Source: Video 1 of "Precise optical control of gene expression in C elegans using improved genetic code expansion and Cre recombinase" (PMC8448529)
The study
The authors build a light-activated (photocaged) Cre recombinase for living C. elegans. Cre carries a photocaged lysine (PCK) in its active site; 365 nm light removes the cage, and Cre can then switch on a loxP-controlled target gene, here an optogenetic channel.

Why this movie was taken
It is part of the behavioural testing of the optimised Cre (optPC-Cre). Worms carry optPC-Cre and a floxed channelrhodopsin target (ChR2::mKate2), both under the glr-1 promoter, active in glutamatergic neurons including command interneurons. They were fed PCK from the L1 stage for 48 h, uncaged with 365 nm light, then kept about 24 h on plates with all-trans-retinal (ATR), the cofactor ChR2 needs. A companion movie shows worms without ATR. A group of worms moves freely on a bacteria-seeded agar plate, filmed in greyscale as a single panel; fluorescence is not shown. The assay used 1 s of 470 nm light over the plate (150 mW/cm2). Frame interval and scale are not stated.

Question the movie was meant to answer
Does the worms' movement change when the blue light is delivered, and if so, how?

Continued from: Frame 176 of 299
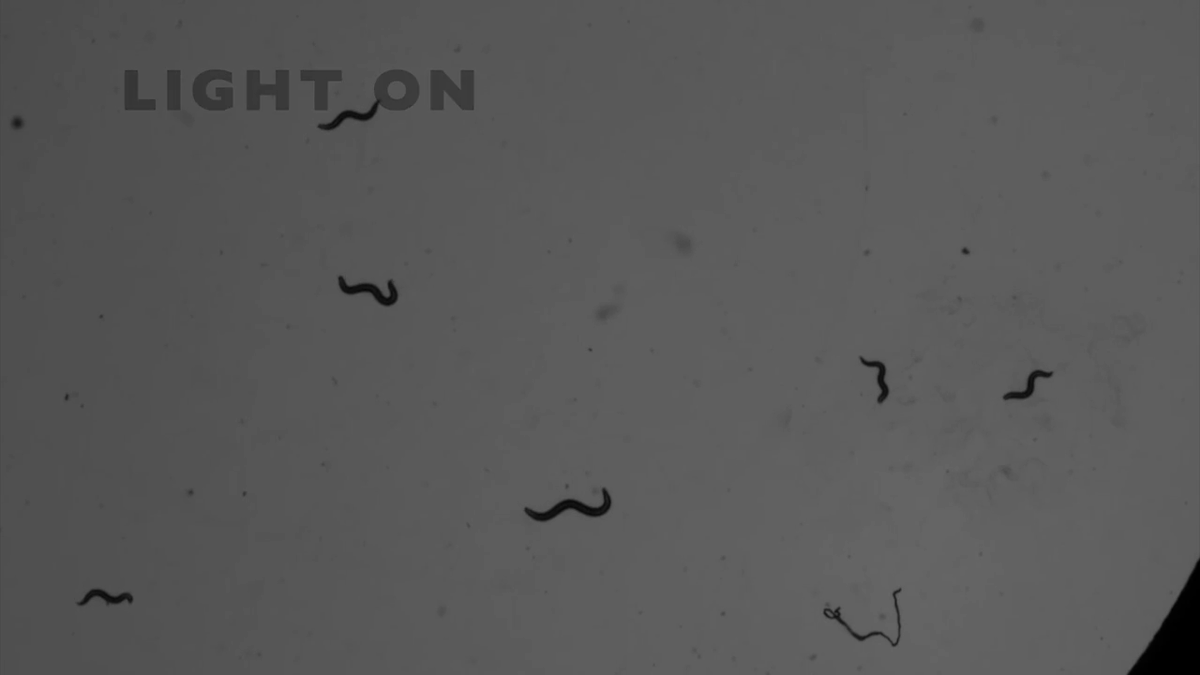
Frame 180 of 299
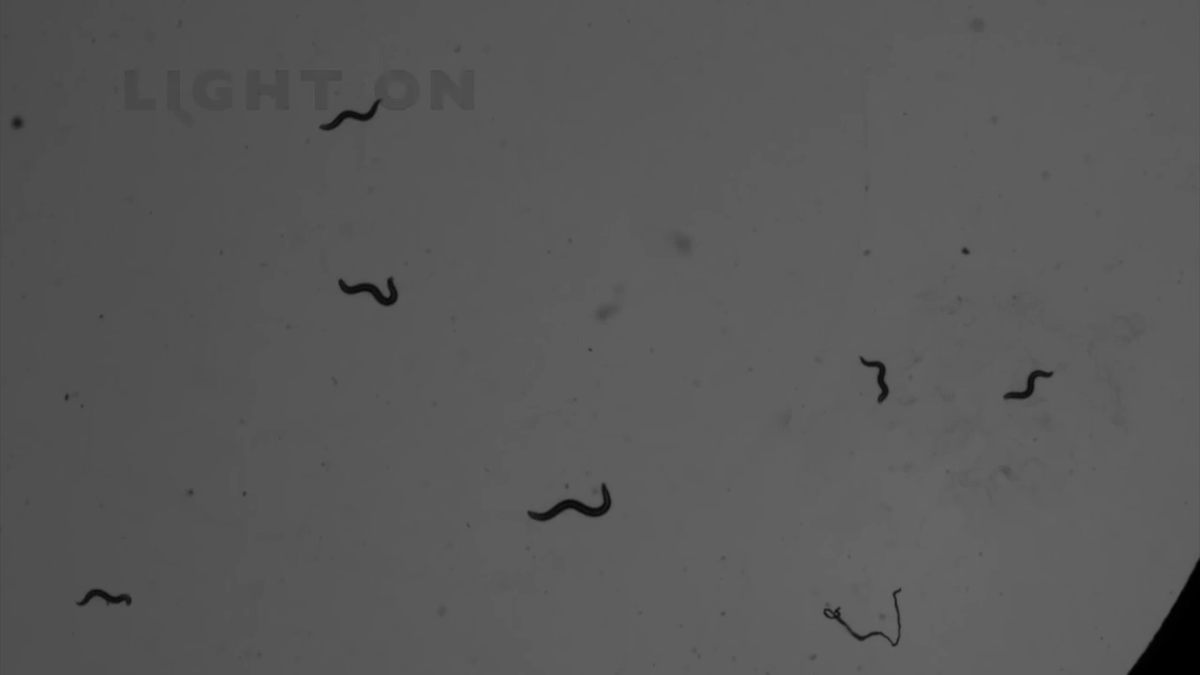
The reversal is now shared by the four most mobile worms as the caption almost disappears. The largest worm slips another 4–5% of its length, its head end drawing in while its tail extends, and the worm below the uppermost one slides about 4% in the same way. The lower-left worm backs by about 2%. Coordinated movement at both ends supports a slow tail-to-head wave driven by A-type motor neurons.

The uppermost worm, held in place for most of the pulse, has now slipped clearly backward along its curve, its tapered tail moving out while its head straightens. Before the light this worm and the lower-left one crawled in opposite directions, and each is now moving against its own earlier course. A mechanical disturbance or a shared spatial cue would not easily produce that, whereas a command acting inside each animal would.

The two right-hand worms nearly hold still. The effect is therefore slow and unequal, but its direction is consistent: since the caption appeared, the animals have backed by roughly a twentieth to a quarter of a body length.

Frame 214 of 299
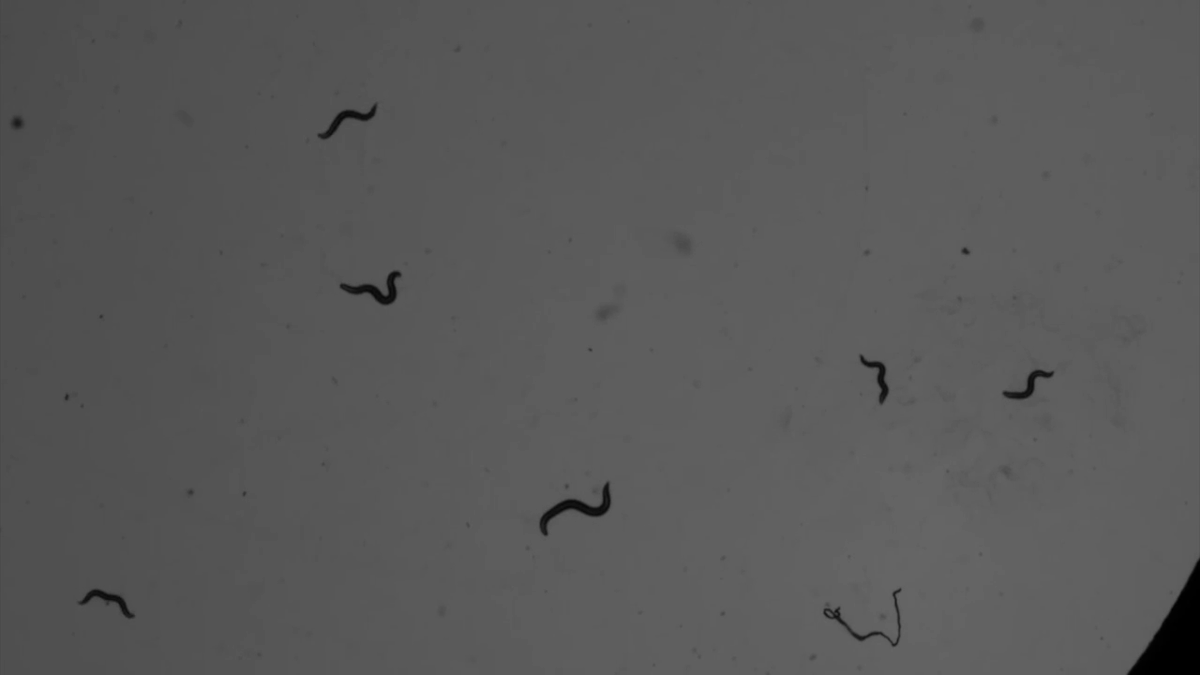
The reversals end one by one, and forward drive returns in three worms with the head bending as it does. The lower-left worm backs slightly, holds until about frame 192, then moves forward by about a tenth of its length while its head swings steeply down. The largest worm slips back a little further, stops, and from about frame 196 creeps forward by a few percent as its head bends sharply. The uppermost worm holds its body in place while its head sweeps to one side, then advances by about a tenth from around frame 200. This order fits AVA drive declining and AVB drive returning, with head motor neurons setting a new bend. In other work RIV and SMD make the head bend that follows a reversal (PMC3614513).

The worm below the uppermost one does not turn around. It slides about 5% further tailward, then slows, and its pointed tail hooks outward. New bends entering at the tail are what backward crawling produces, so its reversal state may be outlasting the stimulus.

The two right-hand worms barely move.

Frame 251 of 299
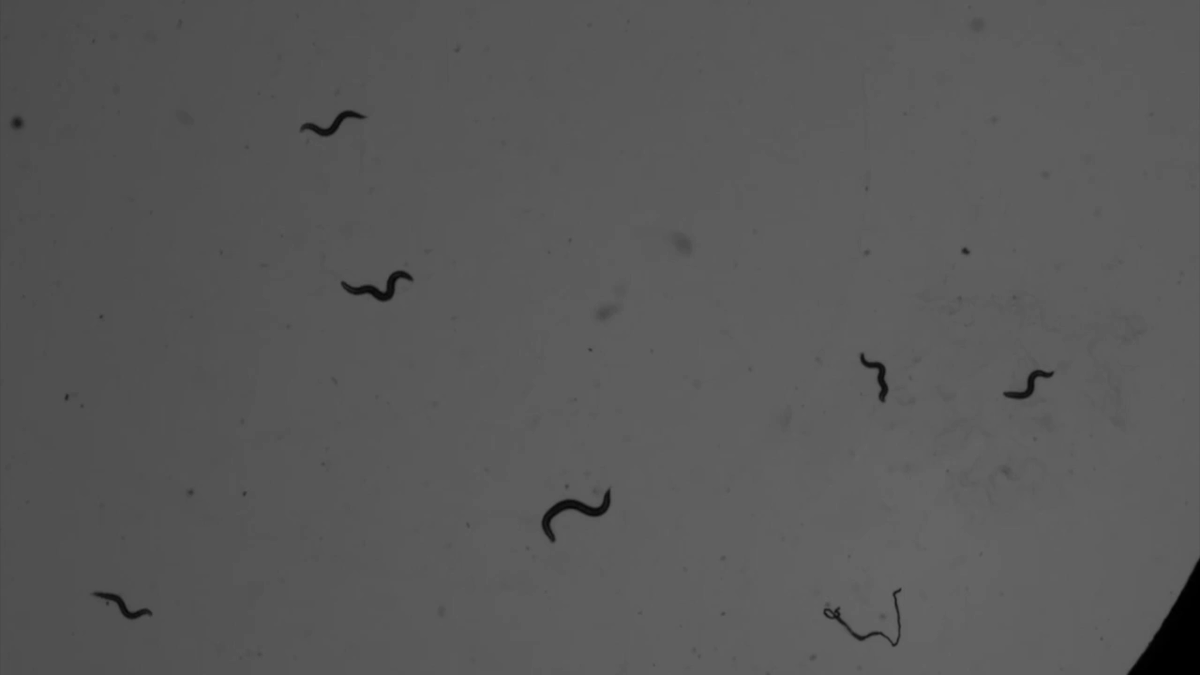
Two worms are again in sustained forward crawling, so their motor circuits are passing bends from head to tail. The uppermost worm advances with its left end leading by about a quarter of its body length and forms a fresh bend there as the rest follows, as expected under AVB drive. The lower-left worm travels the opposite way, right end leading, by a similar distance. Both move close to their pre-light pace and in their original directions relative to their own bodies, so each reversed around the caption and then recovered. This fits AVA drive ending once ChR2 closed.

The largest worm also creeps forward, by about 5% of its length, while it bends its head further inward. Its recovery is slower, with head bending dominating over travel.

The worm below the uppermost one gradually uncurls and extends its hooked, pointed end while its head end moves little. It still slides tailward, by about 7%, and shows no return to forward movement. The two right-hand worms shift by at most 2–3%, close to their quiet state before the light.

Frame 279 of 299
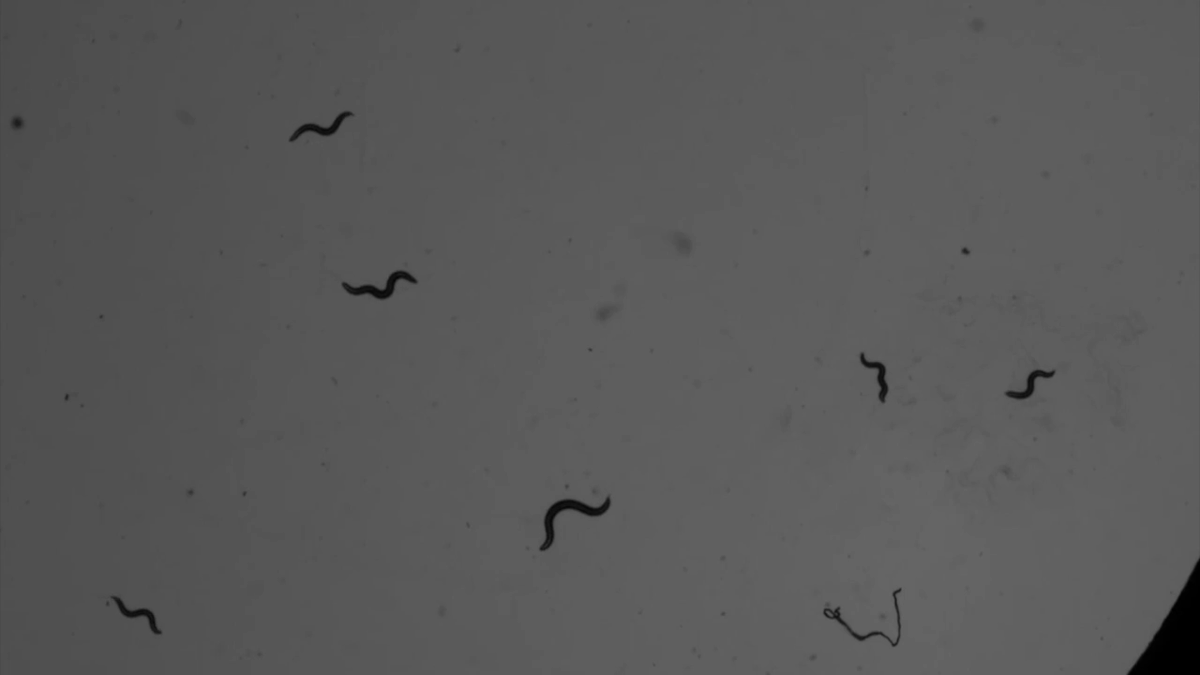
The two travelling worms keep crawling on their recovered courses, and the largest worm picks up forward speed, so endogenous motor drive is regaining control. The uppermost worm advances by roughly a sixth of its body length with its left end leading. The lower-left worm advances by about a third, right end leading, and steers that end into a steeper course as the rest follows, consistent with head bending directing forward crawling.

The largest worm uncurls its lower, head end and pushes it outward by about a seventh of its length while the opposite tip follows. Bends therefore pass along its body again, in the direction opposite to its slide around the caption. It completes the same advance, reverse, advance sequence as the two travellers, which strengthens the brief-reversal reading.

The worm below the uppermost one only extends its pointed end slightly and has not gone forward. It had no forward run to return to before the light, so a slow backing state may persist, although a misjudged head would make this forward creeping. The two right-hand worms barely change.

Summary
Forward command interneurons (AVB, PVC) and reversal interneurons (AVA, AVD, AVE) compete to set crawling direction through motor neurons and body-wall muscle. Uncaged Cre should place ChR2 in glr-1 neurons on both sides of this circuit.

Before the light (frames 1–150), the uppermost and lower-left worms crawl in opposite directions by about 1 and 1.4 body lengths, the largest creeps, the far-right one starts drifting backward from about frame 124, and two hold still. At frames 154–157, as the caption appears, five worms start or speed up a slide toward the probable tail and the uppermost stops advancing; it backs clearly by frame 180. By about frame 185 the largest has backed by about 27% of its length, the worm below the uppermost one by 21%, the lower-left by 18%, and the other three by roughly 5–10%.

Between about frames 192 and 200 the lower-left, largest and uppermost worms turn forward again, and by frame 251 the two travellers are back near their earlier pace, as expected if forward drive recovers once ChR2 closes.

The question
Yes. Movement changes when the light is marked: worms stop or leave their earlier state and back up slowly. Compare frames 150 and 157 (onset), 171 and 180 (backing), and 251 and 279 (recovery). The blunt ends that lead sustained runs are probably heads, making reversal the best reading. It fits AVA activation outweighing AVB and PVC, although glr-1 covers all three (PMC3431400).

The response is clear in three worms that were advancing and in one that was motionless. It is small in the two right-hand worms, and the far-right one was already drifting. In the companion movie without ATR no shared onset occurs: the main crawler keeps going through the caption, two quiet worms stay quiet, and one worm reverses only as the caption ends. This supports dependence on retinal-bound ChR2, but with few animals. Spontaneous reversals or native blue-light avoidance through LITE-1 could still contribute.

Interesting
1. Onset is nearly simultaneous, but distance varies about fivefold, and the uppermost worm pauses before backing. ChR2 level or ongoing forward drive could set the size. Moderate confidence in the pattern, low in the cause. Image mKate2 in each worm's AVA and AVB, then relate it to reversal distance over repeated pulses.

2. Heads bend during and after backing: the lower-left worm resumes on a steeper course (frames 195–279), and the largest bends its head sharply (195–251). Reversal may be coupled to reorientation, as in escape behaviour, where RIV and SMD make the turn (PMC3614513). The glr-1 promoter also covers RMD and SMD (PMC3431400), so ChR2 could bend the head directly. Moderate confidence in the bending, low in the cause. Measure heading change after light-evoked and spontaneous reversals, and with ChR2 limited to AVA.

3. The worm below the uppermost one is motionless until the light, then slides toward its pointed end to the last frame without returning (154–299). A-type motor neurons have intrinsic rhythm that AVA can potentiate (PMC5780044), so backing might persist when forward drive is low. If that end is instead the head, this would be forward movement through AVB or PVC. Low confidence. Identify the head at higher magnification, and restrict ChR2 to forward or reversal command cells.

